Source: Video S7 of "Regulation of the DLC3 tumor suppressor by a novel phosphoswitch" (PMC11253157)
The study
The authors examine how DLC3, a protein that switches Rho GTPases off, is directed to membranes in cultured human MCF7 cells, and whether it has a role in cell division.

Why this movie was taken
It belongs to a set comparing Rho activity in dividing cells with control or DLC3 siRNA. MCF7 cells stably expressing GFP-AHPH, an anillin-derived biosensor for active (GTP-bound) Rho, were transfected with DLC3 siRNA #1 and filmed live after 72 h by spinning-disk microscopy. One representative division event is shown. Left panel ("GFP"): GFP-AHPH. Right panel ("Actin"): the same field with SPY650-FastAct, a live F-actin dye. Both are greyscale. The printed clock (hh:mm) runs from 00:00 to 02:00 over 25 frames, about 5 min apart if evenly spaced. Scale bar 10 µm.

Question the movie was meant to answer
Where and when does the active-Rho signal appear during division of a DLC3-depleted cell, and how does it relate to F-actin?

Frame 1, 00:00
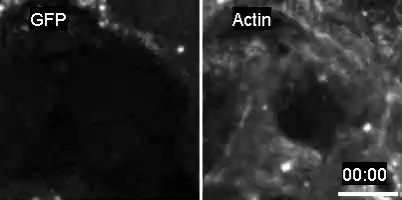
These MCF7 cells are epithelial-like breast cancer cells whose shape depends on Rho. GEFs load Rho with GTP, and GAPs such as DLC3 speed its return to the inactive GDP form. Active Rho drives actin assembly through formins and activates myosin II through ROCK. In dividing animal cells generally, the spindle directs the GEF Ect2 to the equator, where a narrow Rho zone builds the contractile ring. GFP-AHPH binds Rho-GTP, so its local enrichment reports where Rho is probably active, although in HeLa cells a sensor of this type also formed puncta that a second Rho sensor did not confirm (PMC8445605). FastAct shows the filaments. The experiment asks whether losing a Rho "off switch", here probably DLC3, alters the place or timing of that zone.

For now the cells have no equatorial Rho zone, furrow or ring. GFP-AHPH is close to background across the central area and is enriched only in patches and puncta along a curved margin above it, probably a cell–cell contact. Actin is spread through a flat meshwork with oblique bundles and a few bright foci, surrounding a smooth, roughly 12 µm actin-poor area that is probably a nucleus. This looks more like interphase or very early mitosis than a rounded metaphase cell, although the cell that will divide cannot yet be identified with certainty.

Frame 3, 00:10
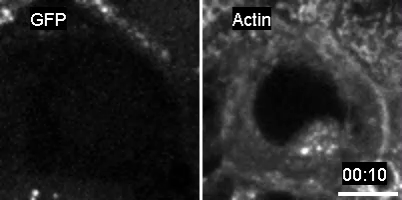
The central cell is probably beginning the rounding that prepares it for division. Its straight actin bundles fade within 10 minutes, while actin collects in a smooth, curved cortical band along its outer side. In other cells entering mitosis, loss of stress fibres and adhesions, followed by cortical stiffening, drives this change.

The actin-poor area, still best read as an intact nucleus, widens modestly, from about 12 to 14 µm in mean width (roughly a third more area), and gains a sharp edge. That is fast for nuclear growth, so the thickening cell, or a focus shift, has probably brought the wider middle of the nucleus into the optical section. A cluster of FastAct-bright puncta gathers in a notch in the nucleus; it could be centrosome-associated actin or dye-loaded vesicles.

GFP-AHPH still marks only the punctate contact above, perhaps belonging to the brighter neighbour, and not the new actin band. Cortical actin is thus reorganising without detectable local active-Rho enrichment, although a weak signal could be missed.

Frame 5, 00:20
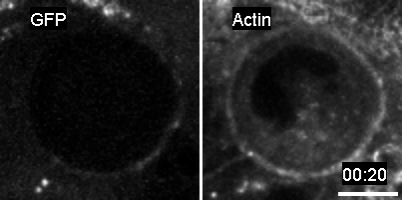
The cell has entered mitosis and rounded up, probably at prometaphase. Its irregular outline has become a circle about 26 µm across, bounded by a thin, continuous actin cortex. In other cells, Ect2 leaving the nucleus in prophase activates Rho, and myosin tension in this cortex works with osmotic pressure to make room for the spindle.

The nucleus has probably broken down. Dye-containing cytoplasm invades its notched side by 00:15, leaving a horseshoe-shaped actin-poor area by 00:20. This is probably the chromosome mass curving around a forming spindle, though no DNA or tubulin marker confirms it. The bright puncta disperse as the notch opens, which fits vesicles gathered near a centrosome.

GFP-AHPH now faintly lines the lower cortex, overlapping strong actin, the first sign of active Rho there. The signal could partly belong to an adjoining membrane. With one-sided enrichment and no furrow, this is not yet a cytokinetic zone.

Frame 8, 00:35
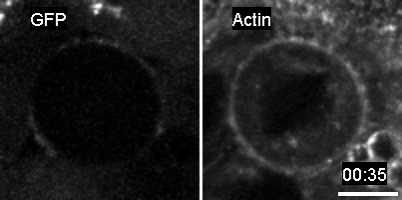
The cell is progressing from prometaphase towards metaphase and rounding further. Its cross-section shrinks from about 26 to 23 µm and becomes almost perfectly circular, consistent with a taller cell under cortical tension, although a focus change could contribute.

The horseshoe-shaped actin-poor area fills in by 00:25, then moves towards the cell centre and is a compact oblique band by 00:35. Chromosomes being gathered onto a spindle would produce this, because the spindle and chromosomes exclude organelles and much of the dye-containing cytoplasm. If the band marks the plate, the future equator should meet the cortex at its two ends.

Active Rho still has no stable zone. The earlier lower-cortex GFP-AHPH enrichment fades, and weak patches appear on other flanks, including the lower left. The cell interior is darker than its neighbours, so it probably carries little sensor; some edge signal may belong to adjoining membranes. Actin meanwhile remains a continuous cortex, without a furrow.

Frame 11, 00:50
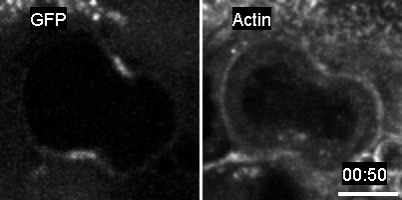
The cell has gone from a round metaphase-like state to a furrowing anaphase within five minutes, and active Rho has now become an equatorial zone. Until 00:45 the cell stays circular. GFP-AHPH is weak and patchy, with one faint stretch holding on the flank facing the lower-left neighbour, away from the future furrow. By 00:50 that stretch is gone, two short, bright GFP-AHPH bars about 5–6 µm long face each other across the new waist, and the polar cortex keeps only weak signal. The equator has narrowed from about 23 to 12–13 µm, so Rho activation and ingression begin within the same sampling gap. The upper indentation is the deeper one.

The actin-poor area stretches along the long axis into both halves, consistent with separating chromosomes and an elongating spindle. The earlier band turned about 15° between 00:35 and 00:45, until its ends pointed within about 10° of the line joining the two bars. This supports a metaphase plate that set the equator. In other cells, falling Cdk1 activity lets centralspindlin recruit and activate Ect2 here.

Actin is less confined than Rho: it brightens modestly at the upper furrow but persists around the poles. The lower actin line extends beyond the cell, so a neighbour probably contributes. The control cell of this set also shows two equatorial bars in its first furrowed frame, so the zone's placement looks normal here.

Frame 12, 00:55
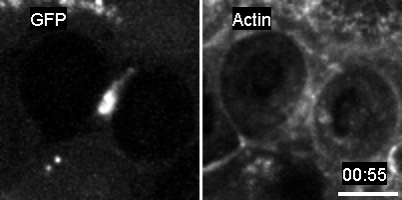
The contractile ring has closed most of the way within five minutes, leaving two rounded daughters about 14–18 µm across. The two GFP-AHPH bars have merged into one bright, roughly 2.5 by 4.5 µm patch near the midpoint of the former equator, so active Rho travelled inward with the furrow tip. Its greater brightness may reflect the zone being packed into less membrane as well as more Rho loading. A fainter tail traces the upper cleft, perhaps Rho not yet switched off on ingressed membrane, or signal from a neighbour.

Actin also fills the region between the daughters, but more broadly and dimly than the sensor; neighbours bordering the cleft probably contribute. A dark bar parallel to the division plane in one daughter is probably its chromosome mass, suggesting late anaphase or telophase.

Whether a thin bridge remains cannot be resolved. Rho is focused and ingression is fast, so this cell shows no obvious failure to furrow.

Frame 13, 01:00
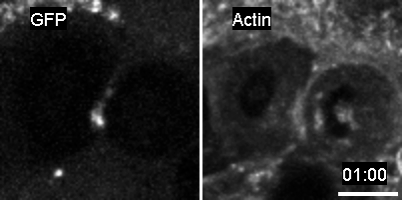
The daughters have passed from ring constriction into late cytokinesis, and the active-Rho focus between them is weaker in this frame. The GFP-AHPH patch dims and contracts to about 2 by 3 µm, and its tail along the cleft fades to a few weak spots. Puncta in the neighbouring cell stay bright, so bleaching does not explain the loss, but the patch also shifts by about 3 µm and may have partly left focus. Some Rho may be switching off on ingressed membrane, though one frame cannot separate that from a focus change. The remnant sits near the presumed midbody, which is not itself labelled.

Actin does not fade with the sensor along the cleft: a crescent now lines the interface, with the Rho patch over only its lower part. This could be ring remnant or new daughter–daughter cortex.

One daughter loses its round outline and becomes angular, probably starting to respread, while its sister stays round. Each holds a compact actin-poor area, probably chromatin or a reforming nucleus; the rounder daughter's is C-shaped, with FastAct-bright puncta around and inside its curve.

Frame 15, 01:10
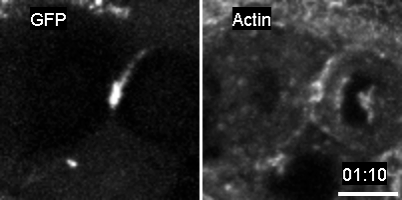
The daughters keep Rho active at their new interface. The GFP-AHPH patch brightens again by 01:05 and at 01:10 is a bar about 2 by 4.5–5 µm. With its tail along the upper interface, the whole sensor-rich stretch is 9–10 µm long, so the tail itself is 4–5 µm. The dim patch at 01:00 was therefore a brief dip, from focus or from Rho itself.

Actin now matches Rho more closely. FastAct condenses into a small bracket-like cluster at the bar and a strand along the tail, while the lower interface has thin actin and almost no sensor. Rho-driven assembly around the presumed midbody, or at a new daughter–daughter junction, could explain this.

About 20 minutes after furrowing, the focus remains strong. In the control cell of this set the focus also brightens again after a brief dip, but has fallen to a faint patch 20 minutes after its furrow appears. Reduced DLC3 could prolong Rho activity here, though one cell of each kind cannot establish it.

One daughter's actin-poor nuclear area blurs, which may be flattening or a change of focus. Its sister stays rounder, its chromatin or reforming nucleus still curved around bright FastAct material, possibly clustered vesicles near the centrosome.

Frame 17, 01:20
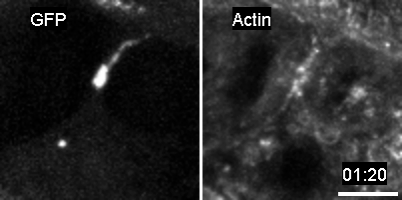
The daughters hold a stable Rho platform where they remain joined. The GFP-AHPH bar stays bright and about 4 µm long, becoming slightly stubbier, while its tail reaches farther, to roughly 7–8 µm. The bar shifts about 4 µm, but the neighbour's bright punctum and the nearer daughter's nucleus move with it, so the local cells are probably moving or drifting together rather than the bar sliding along the interface. Active Rho here fits a persisting midbody region, though no midbody marker confirms it.

FastAct straightens from a bracket into a beaded strand through the bar, probably new daughter–daughter cortex. Beyond the strand, the sensor tail bends along the upper border, so its far end may belong to contact with the upper neighbour.

The rounder daughter loses its smooth outline in this plane, shows small curved protrusions at its lower edge, and its actin-poor area largely fills in. It may be starting to respread, or the section may have moved to another level of the cell. The other daughter's actin-poor area is again distinct, as an oblong, so its nucleus is probably still compact.

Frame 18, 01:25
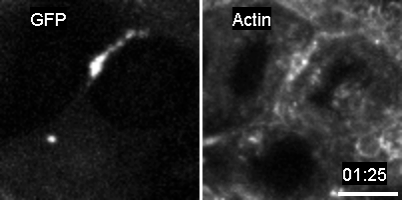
The daughters are consolidating their shared boundary while Rho stays active at its centre. The GFP-AHPH bar remains bright but tapers into the upper tail, which becomes beaded and reaches about 10 µm. On the opposite side the bar ends in a short spur. Below that, the fainter signal is no brighter than the lower neighbour's cytoplasm and runs into that cell's pointed tip, so it is probably the neighbour wedged thinly between the daughters rather than active Rho spreading from the bar.

FastAct now broadens into a band, with two parallel edges in places, that reaches angular corners with the neighbours above and below. This suggests two apposed daughter cortices joining the epithelial-like sheet. The sensor's far end bends along the actin-rich upper border, strengthening the case for a neighbour contact there. The bar and actin band shift together by about 2 µm, so the interface itself is probably moving.

The rounder daughter's actin-poor area is visible again, curved around vesicle-like FastAct rings, so its chromatin or nucleus has kept its bent form and the section level probably varies between frames.

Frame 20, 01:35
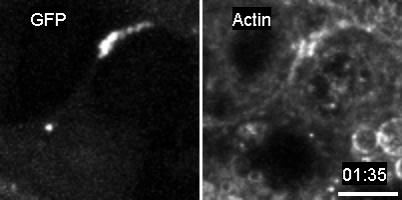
The daughters keep Rho active at their junction, and they carry it with them as they move away from the lower neighbour. The GFP-AHPH bar travels about 4 µm towards the upper contact. The nearer daughter's nucleus moves about 3.5 µm in the same direction, whereas the neighbour's punctum moves only about 2 µm. Most of the bar's travel is thus movement of the daughter pair, with little sliding along their interface, although tilting through focus could contribute.

Active Rho stays concentrated: the bar lengthens slightly, from about 4–5 to 5–6 µm, and the upper tail shortens to about 6 µm. Below the bar a faint thread still runs down to the lower neighbour's tip at 01:30 and 01:35, no brighter than that cell's cytoplasm, so the neighbour probably still reaches between the daughters.

FastAct condenses into short, bright parallel strands at the bar, with a fainter line below, consistent with Rho-driven assembly there. The rounder daughter has a smooth outline, so it has not clearly respread in this plane. Its actin-poor area breaks into patches among puncta, which could reflect nuclear reorganisation or another focal level.

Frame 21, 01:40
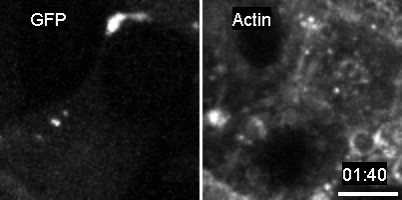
The daughters are separating active Rho from most of their shared boundary. The GFP-AHPH bar moves another roughly 4 µm upward, while the nearer daughter's nucleus and the lower neighbour's puncta move only about 1–2 µm. The bar now advances along the interface as well as moving with the cells, and is probably being carried towards the corner where the daughters meet the upper cell. It remains bright but shortens to about 4 µm, with its tail flattened along the upper border.

Below it, FastAct shows two faint, parallel strands with almost no sensor, supporting two apposed daughter cortices that persist without strong Rho activity. Actin near the bar is now a small cluster of puncta slightly to one side, and the strand along the tail has dimmed. Persistent Rho thus does not guarantee dense filaments in this plane.

The rounder daughter loses its curved edge and its actin-poor patches. It may be flattening against its neighbours, although a focus change could do this, as its outline has already come and gone between frames.

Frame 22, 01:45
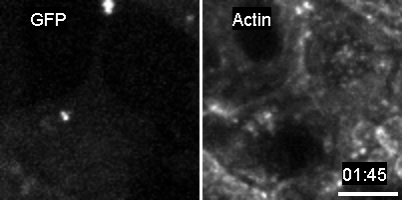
The daughters now carry their active-Rho focus towards the upper end of their junction, while the rest of that junction gains actin without regaining Rho. The GFP-AHPH patch moves at least 3 µm further up, although the nearer daughter's nucleus hardly moves, and is compact, roughly 2 by 3 µm. It now touches the edge of the field, so its shortening and the missing tail may be cropping and do not show Rho being switched off. The adjacent FastAct puncta travel a similar distance and stay just to one side, suggesting that Rho and actin belong to one structure, plausibly a midbody remnant or the corner contact with the upper cell.

Below it, the two faint actin strands give way to one brighter, beaded line with almost no sensor. The apposed cortices may be drawing together as an adhesive junction, though tilt or focus could merge them. A faint line from its lower end probably marks one daughter's border with the lower cell.

That lower neighbour's round actin focus becomes a streak, so contacts outside the division are remodelling too.

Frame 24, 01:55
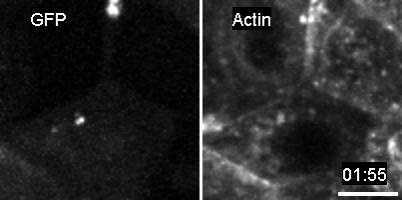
The daughters have built a strong shared actin boundary, while active Rho stays at its upper end. The GFP-AHPH patch nearly leaves the field at 01:50 but is back by 01:55, bright and compact, so its upward travel has not continued. It now overlaps FastAct puncta capping the actin line, marking one end of it, probably a midbody remnant.

FastAct shows two strands at 01:50, then one straighter, brighter line running down to the corner where both daughters meet the lower cell. This fits cortices pressed together under junctional tension, though focus could contribute. The sensor is only a faint thread there, no brighter than the lower neighbour's cytoplasm and continuous with that cell's pointed tip. Little Rho activity, or activity below detection, therefore accompanies this actin, and the thread itself may be a thin wedge of the neighbour.

One daughter's actin-poor area is rounder and probably a nucleus; its sister remains full of puncta. The lower neighbour's bright sensor punctum moves about 2.5 µm sideways, and its actin cluster loosens, so its remodelling continues independently.

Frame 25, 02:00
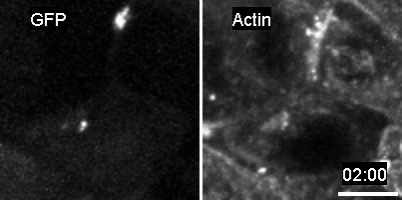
The daughters end the movie still separated, with active Rho held at one end of a boundary otherwise built of actin. The whole GFP-AHPH patch is now in view, an oblique bar about 2 by 4 µm. It moves back about 2 µm while the lower neighbour's punctum moves only about 1 µm, so its upward travel was not sustained. It overlaps the brightest FastAct puncta, which fits a midbody remnant or a corner contact.

Below it, the actin boundary tilts and thickens into a beaded band about 12 µm long, with barely any sensor. The daughters' nuclear areas blur or rearrange, probably through a focus change, so nuclear reassembly cannot be judged.

Across this division, Rho formed a sharp equatorial zone with furrowing and left a focus that was still bright about 70 minutes later, outlasting ingression. The furrow did not visibly regress, though abscission cannot be resolved. In the control cell of this set the focus is bright 15 minutes after the furrow appears and only a faint patch from 20 to 35 minutes, when that movie ends. The difference fits slower Rho inactivation without DLC3, but two cells filmed in single planes cannot prove it.

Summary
These MCF7 cells divide by reorganising a Rho-controlled actin cortex. GEFs load Rho with GTP, GAPs such as DLC3 switch it off, and active Rho drives actin assembly and myosin contraction. From 00:00 to 00:20 the flat cell lost its straight bundles, rounded up within a continuous actin cortex and probably broke down its nucleus. Until 00:45 it stayed round, with only weak, patchy GFP-AHPH on its cortex, while an actin-poor band, probably the chromosomes on a spindle, formed and turned towards the future furrow plane. By 00:50 active Rho faced itself across the equator in two bars as the furrow entered. By 00:55 ingression had nearly finished and the bars had merged into one patch. From 01:05 to 02:00, after a brief dip at 01:00, a bright Rho focus persisted, probably at the midbody region. It first moved with the daughters, then after 01:35 also advanced to the upper end of their boundary. That boundary became a beaded actin band with little sensor. The daughters stayed apart, but abscission could not be resolved.

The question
The movie answers this partly. Where and when are clear for this one cell: active Rho is weak and patchy before 00:50, becomes a paired equatorial zone at 00:50, merges at 00:55, and remains as a focus near or at one end of the daughter boundary (01:10, 01:40, 02:00). F-actin is broader. It lines the whole cortex before and during furrowing, overlaps Rho best around 01:10 and 02:00, and forms most of the late boundary with almost no Rho. In the control cell of the same set, the equatorial bars and fast ingression look alike, but the focus falls from 6 to under 2 times background between 15 and 20 minutes after the furrow appears. A cell given a second DLC3 siRNA keeps a weaker, fragmented patch for at least 50 minutes. Together these suggest that DLC3 loss leaves the zone's placement intact and prolongs Rho activity afterwards. That is three single-plane cells, so it needs counts, knockdown confirmation and certainty that this is S7.

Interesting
1. Active Rho remains focused about 70 minutes after furrowing begins, whereas the control's is faint after 20. It could be sustained midbody signalling, slow inactivation or trapped sensor; a sensor of this type can form puncta that another Rho sensor does not confirm (PMC8445605). The persistence is certain, its cause is not. Image a midbody marker such as MKLP1, photobleach the sensor, and compare control, knockdown and DLC3-rescued cells with a second Rho sensor.

2. The daughters build actin along a boundary where sensor is barely detectable (01:40, 02:00). Arp2/3-driven assembly at new adhesions could explain it, though low sensor expression could hide weak Rho. I am moderately sure. Label E-cadherin, inhibit Arp2/3 or formins, and use a Rac sensor.

3. The lower neighbour, marked by its brighter sensor background, points into the base of the daughter boundary from 00:55 to 02:00. At 01:25–01:30 its tip narrows to a thread reaching the Rho focus. The neighbour may wedge into the cleft, limiting daughter–daughter contact. A brighter wedge also enters the control's cleft, so this is probably ordinary for these cells. Whether it pushes the focus upward is only a guess, since tilt could mimic this. Test with z-stacks, differently labelled neighbours and isolated dividing cells.

